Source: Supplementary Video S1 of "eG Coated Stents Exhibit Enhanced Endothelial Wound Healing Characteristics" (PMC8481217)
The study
The authors build an in vitro coronary artery model, a tube of soft collagen I hydrogel with a 3.0 mm channel lined by a monolayer of bovine aortic endothelial cells under flow. They scratch the endothelium with a hooked metal wire, deploy a cobalt-chromium stent (bare, or with a thin electro-grafted polymer layer) and follow the endothelial wound.

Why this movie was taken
It documents the stenting procedure in the model, not the later healing. The view is transmitted light (brightfield/phase contrast), greyscale, with no fluorescent marker shown; a single panel looks through the transparent tube wall. The cells were scratched before stenting. The stent (80 µm struts) is mounted on a balloon catheter; flow is halted for the procedure, and the stated balloon inflation is 15 atm for 5 s. Which stent type is shown, the frame interval and the scale of this file are not stated.

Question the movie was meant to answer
What happens inside the channel, and to its wall and cell lining, during the stent deployment procedure?

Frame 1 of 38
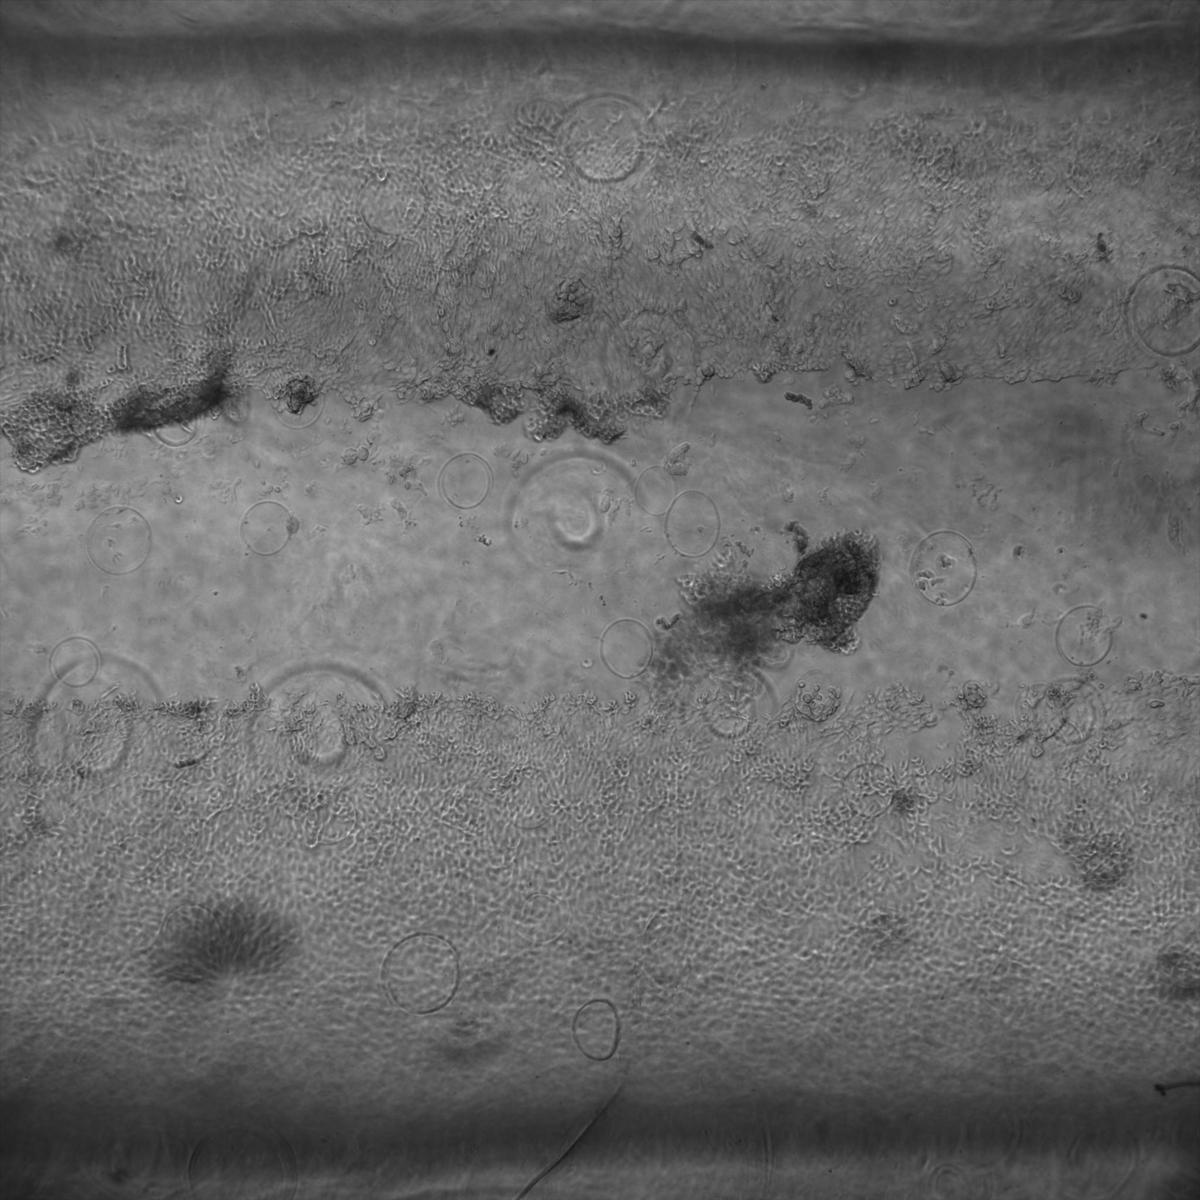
The endothelium here is a single sheet of bovine aortic cells lining a channel in soft collagen I gel, a simplified artery with no smooth muscle or blood. Such a sheet normally separates flowing medium from the matrix; its cells hold each other through junctions, grip the collagen through integrins and sense shear stress. When cells are lost, neighbours normally spread and migrate in to cover the exposed matrix. The experiment is about to ask what a balloon-expanded stent does mechanically to this compliant wall and to a lining that is already wounded.

At this moment the lining is injured but not yet stented: no catheter or strut is in view. The hooked wire has stripped a continuous lane along the vessel axis, leaving nearly smooth collagen between two fields of densely packed, cobblestone-textured cells. If the dark bands at either side are the channel walls, the lane is roughly 0.9 mm wide. Its margins are abrupt and ragged, and cells have peeled into dense, folded clumps along one edge, with another mass lying over the bare lane. This suggests that cell–cell adhesion held while the sheet was torn from its matrix. I see no clear front of spreading cells, consistent with a fresh wound, though one frame cannot show migration. The round outlines are probably bubbles or gel defects.

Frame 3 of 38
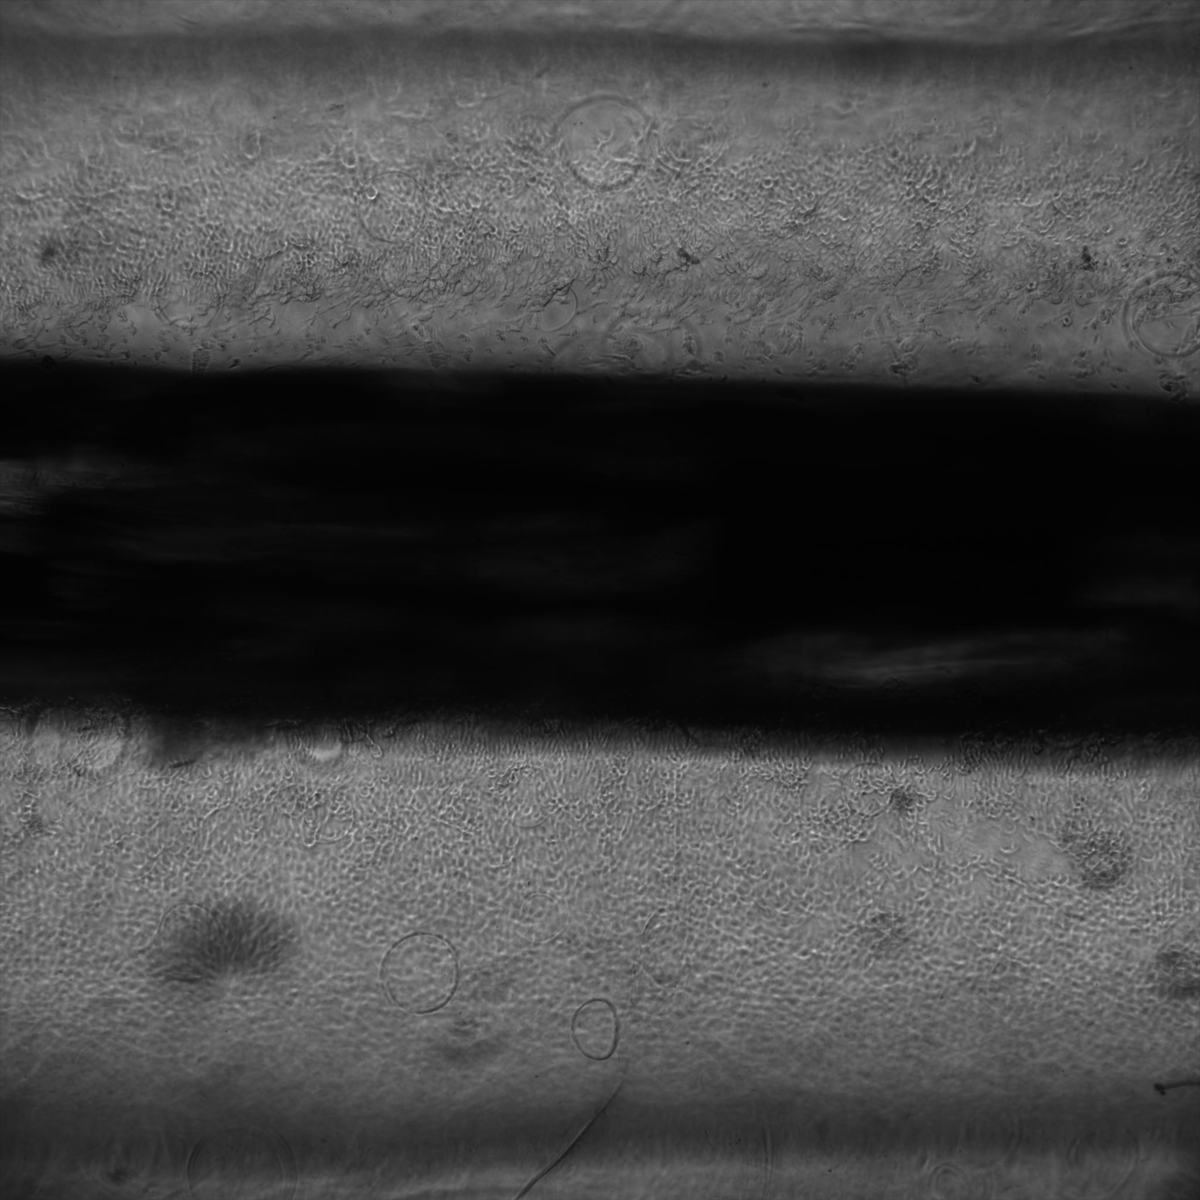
The crimped stent and its balloon catheter have probably now entered the channel, so the lining meets the hardware before any expansion. An opaque cylinder, about 1 mm across if the channel is 3 mm, hides the scratched lane. No struts are resolved, and the outer walls keep their spacing, so the collagen is not yet visibly stretched.

The passage seems to have injured one side further. Beside the device, the upper endothelial field, previously packed almost to the wound edge, now has a strip of smoother matrix with scattered cells, and a nearby clump is gone. Probably the catheter sheared off weakly anchored cells; local wall displacement or refocusing could contribute, since landmarks there shifted slightly. The opposite field stays cobblestoned and in place, so contact was probably uneven. The loose mass in the lane changed shape before the device arrived, supporting poor attachment; its fate is now hidden. Such an abrupt loss fits mechanical stripping, not active cell retraction.

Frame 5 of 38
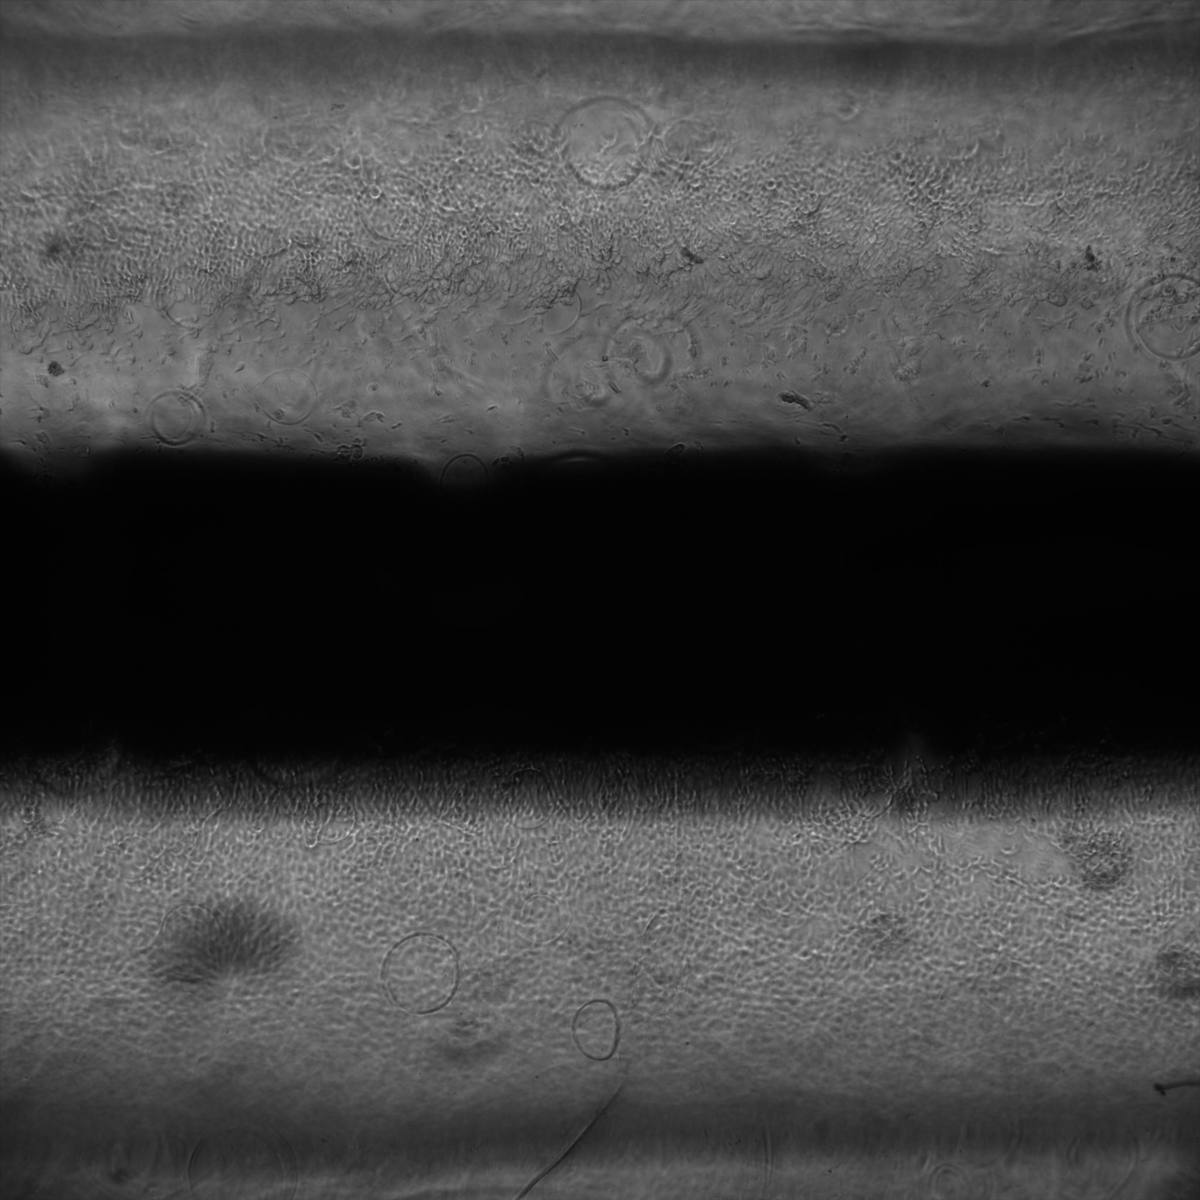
The collagen wall and its lining are still meeting an unexpanded device: the catheter is sliding and settling sideways, not dilating the channel. The opaque cylinder is no wider than before and has moved about 0.2 mm toward the intact endothelial field, while the channel walls have not spread apart.

That shift uncovers matrix with only scattered, isolated cells and small clumps. The part beside the surviving field was covered by packed sheet and folded clumps before the device arrived, so it is fresh loss, probably dating from the device's entry, and it widens the bared strip to roughly 0.25 mm. Only the part farther in is original scratch lane coming back into view. The folded mass is not recognisable in the uncovered part. On the other side, the cells stay cobblestoned up to and within the device's shadow, so the shift has caused no visible peeling there.

A rounded dark bulge, probably an air bubble carried in on the catheter, came and went beside the device. Passing air–liquid interfaces can detach endothelium in other systems, but cells where its outer rim lay largely remain. Round outlines that stayed fixed throughout are more likely gel defects.

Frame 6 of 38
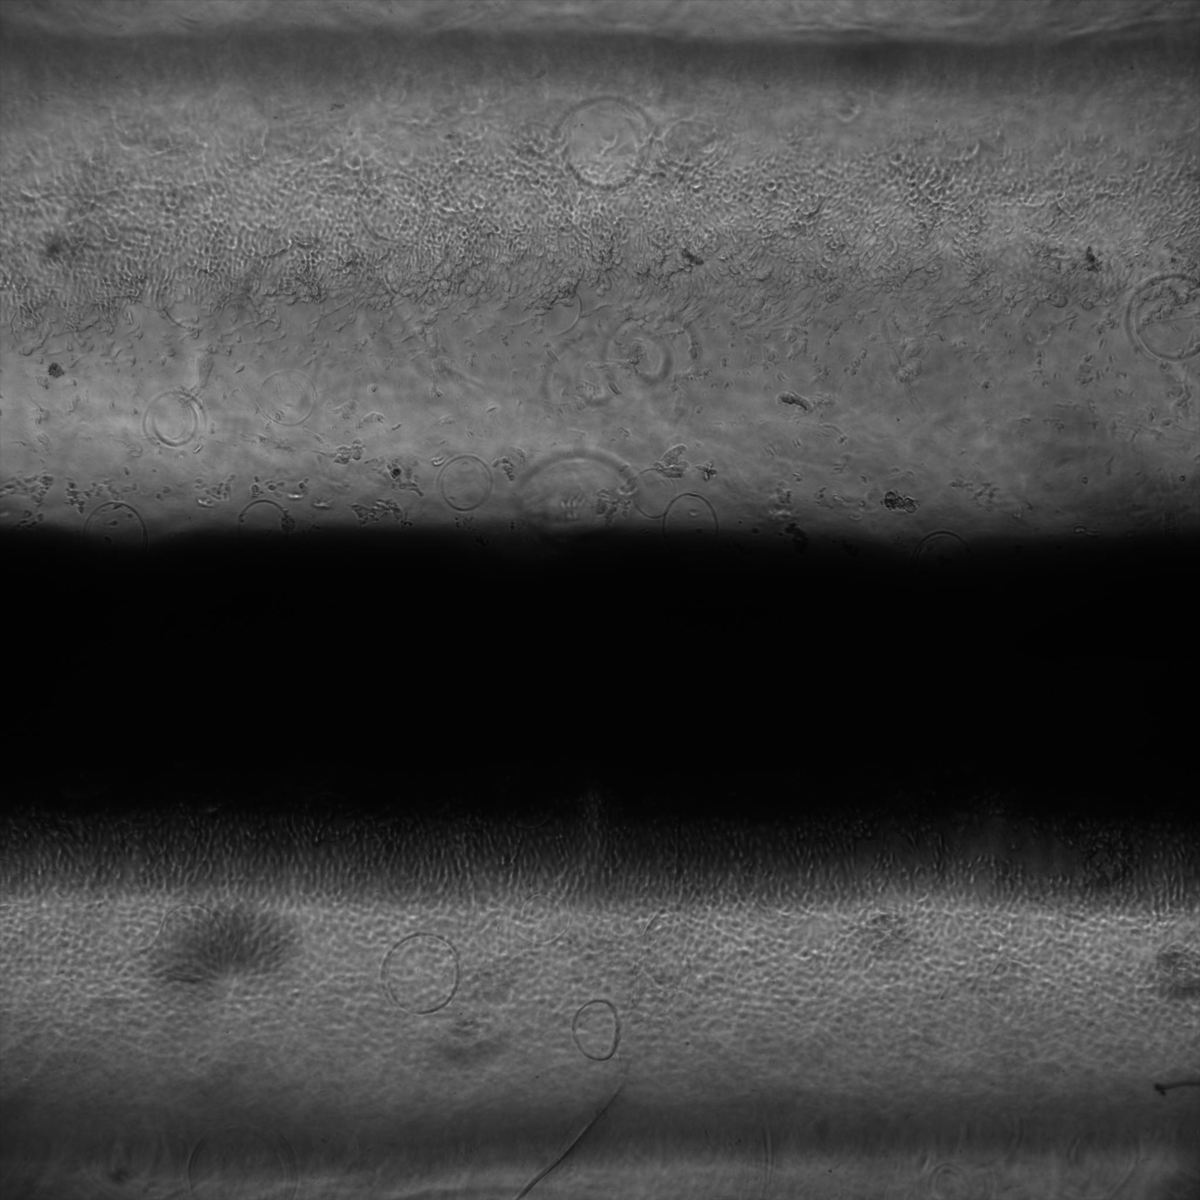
The still-unexpanded device slides a further 0.2 mm or so toward the intact endothelial field, and the soft wall does not visibly yield. The opaque cylinder is no wider, and both channel walls and the gel defects hold their positions, so the collagen shows no dilation.

The matrix it uncovers carries small clumps of rounded cells strung along the vessel axis. Similar groups already lay at these same places, beside the same gel defects, before the device arrived, so most are remnants of torn sheet left by the scratch rather than cells rolled up by the catheter. They have survived its passage with only small changes of shape, which suggests some residual attachment to the collagen. The large folded clumps that hung over the lane's edge just beside them are gone, so the catheter took the bulky, poorly anchored tissue and spared much of the flat debris.

On the other side, the cells newly entering the device's shadow remain a packed sheet, with no visible peeling. They look streaked across the vessel, but this appearance travels with the shadow, and the same area looked cobblestoned before. It is therefore an illumination effect, not cell elongation or realignment.

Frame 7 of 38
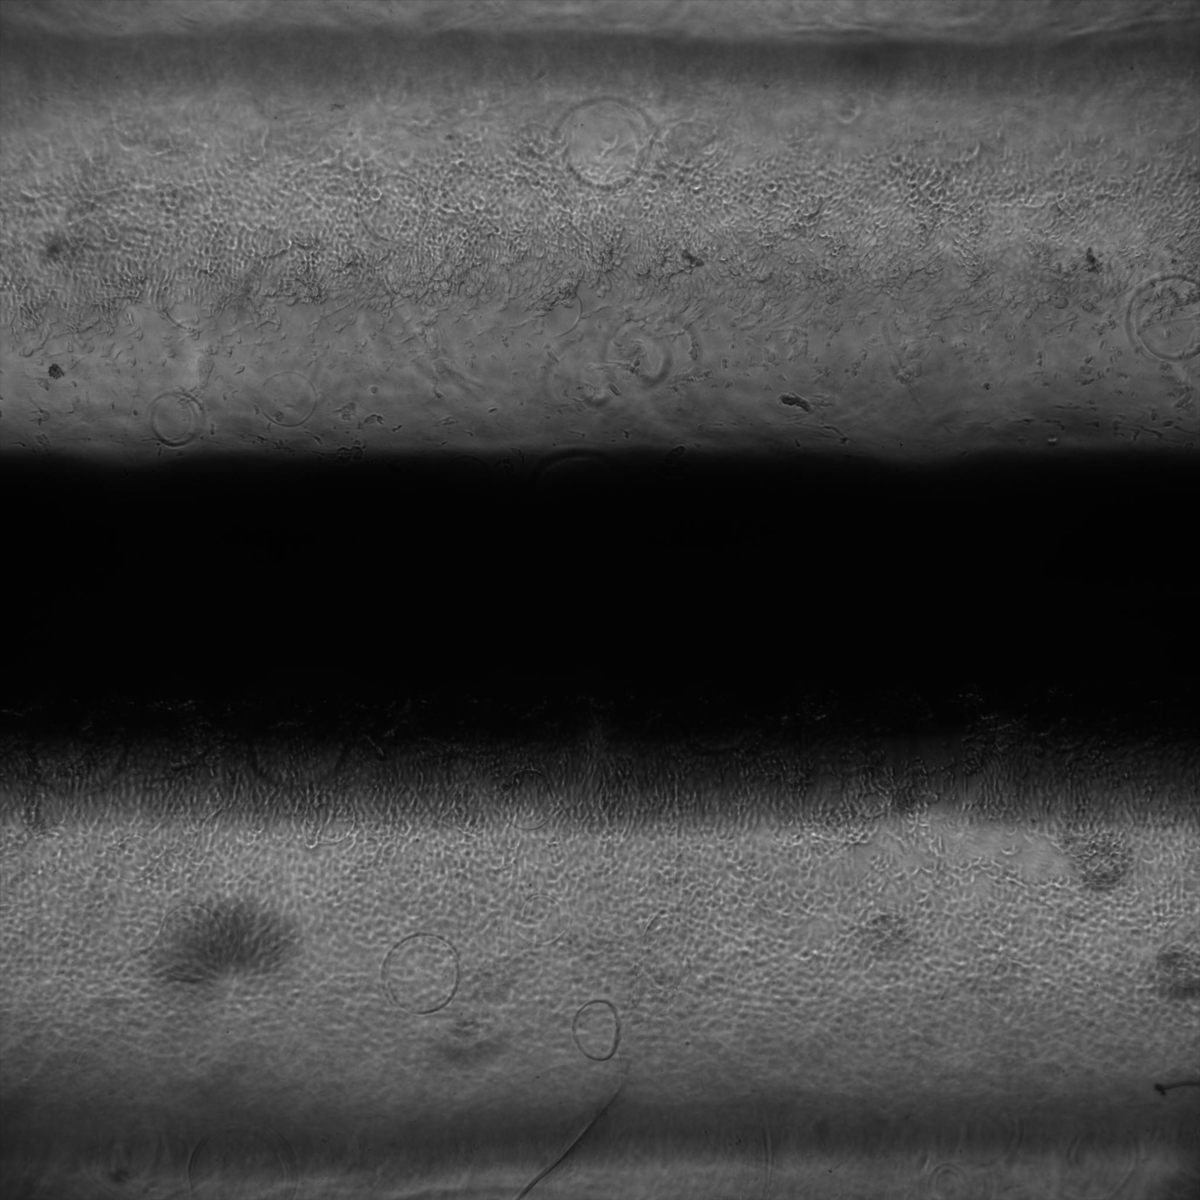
The unexpanded device has reversed, sliding about 0.2 mm back toward the wounded field, and the collagen wall again shows no dilation: the opaque cylinder keeps its width, and the channel walls and gel defects stay in place. It is still a loose body shifting inside a wider channel.

On the side it left, the endothelium has come through this contact essentially unchanged. Cells that looked streaked in the shadow are cobblestoned again now that they are lit, confirming that they had not realigned.

Toward one end of the view the sheet has a small smooth gap with a ragged margin, probably bare collagen. The same gap, with the same outline and the same dark cell mound beside it, was there before the device arrived, so it belongs to the scratch, or to incomplete coverage, rather than to catheter abrasion.

Across the device, the small clumps still in view hold their places as its edge returns over the matrix, so this slide did not visibly sweep them ahead.

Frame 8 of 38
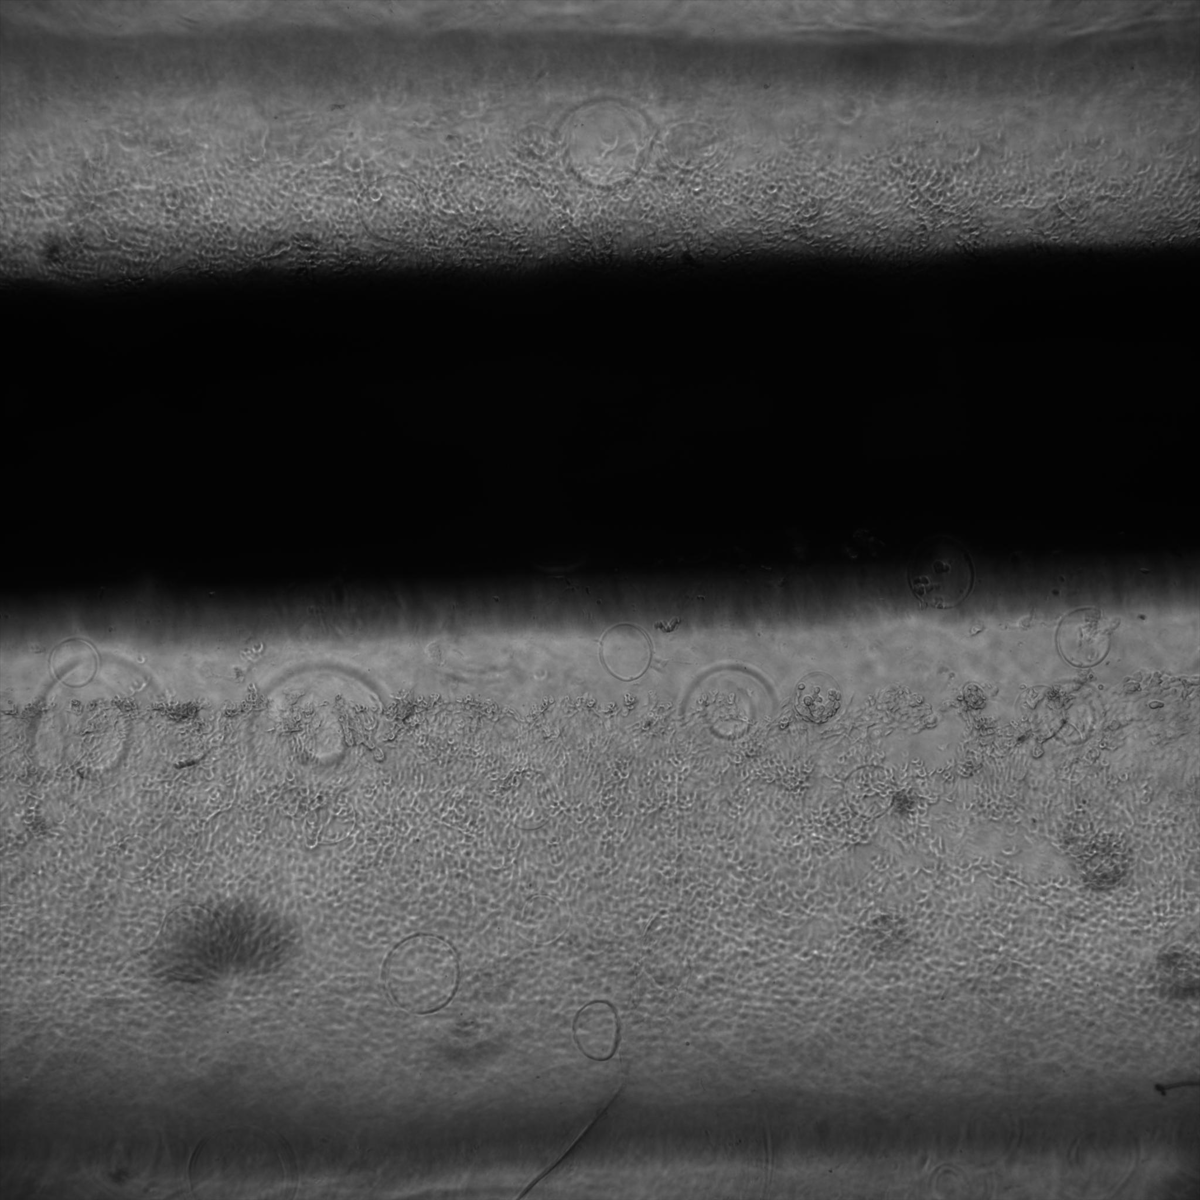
The device, still unexpanded, slides about 0.5 mm further toward the wounded field and tilts slightly, covering most of the stripped matrix and reaching the remaining cells there. The collagen does not dilate: the channel walls and gel defects hold their places and the opaque cylinder is about as wide as before.

Moving away, it uncovers the opposite wound margin, where packed endothelium ends abruptly in a nearly straight line edged with rounded, heaped cells. This is the original wire-scratch margin, almost unchanged, with torn cells rolled back on their neighbours while the sheet behind stayed anchored. Repeated sliding has not stripped this side. The folded mass that lay over the lane here, and reached onto this margin, is gone from the uncovered part, and intact packed cells lie where it had rested, so it was loose torn sheet and the device has probably carried it off. Measured to the opposite margin seen a frame earlier, the sparse lane is now roughly 1.1 mm wide, against 0.9 mm at first, supporting earlier loss on the other side.

The small gap in the surviving sheet is part of a patchy zone reaching back toward this margin. That zone keeps the pattern it had before the catheter came in, so it is pre-existing damage or thin coverage.

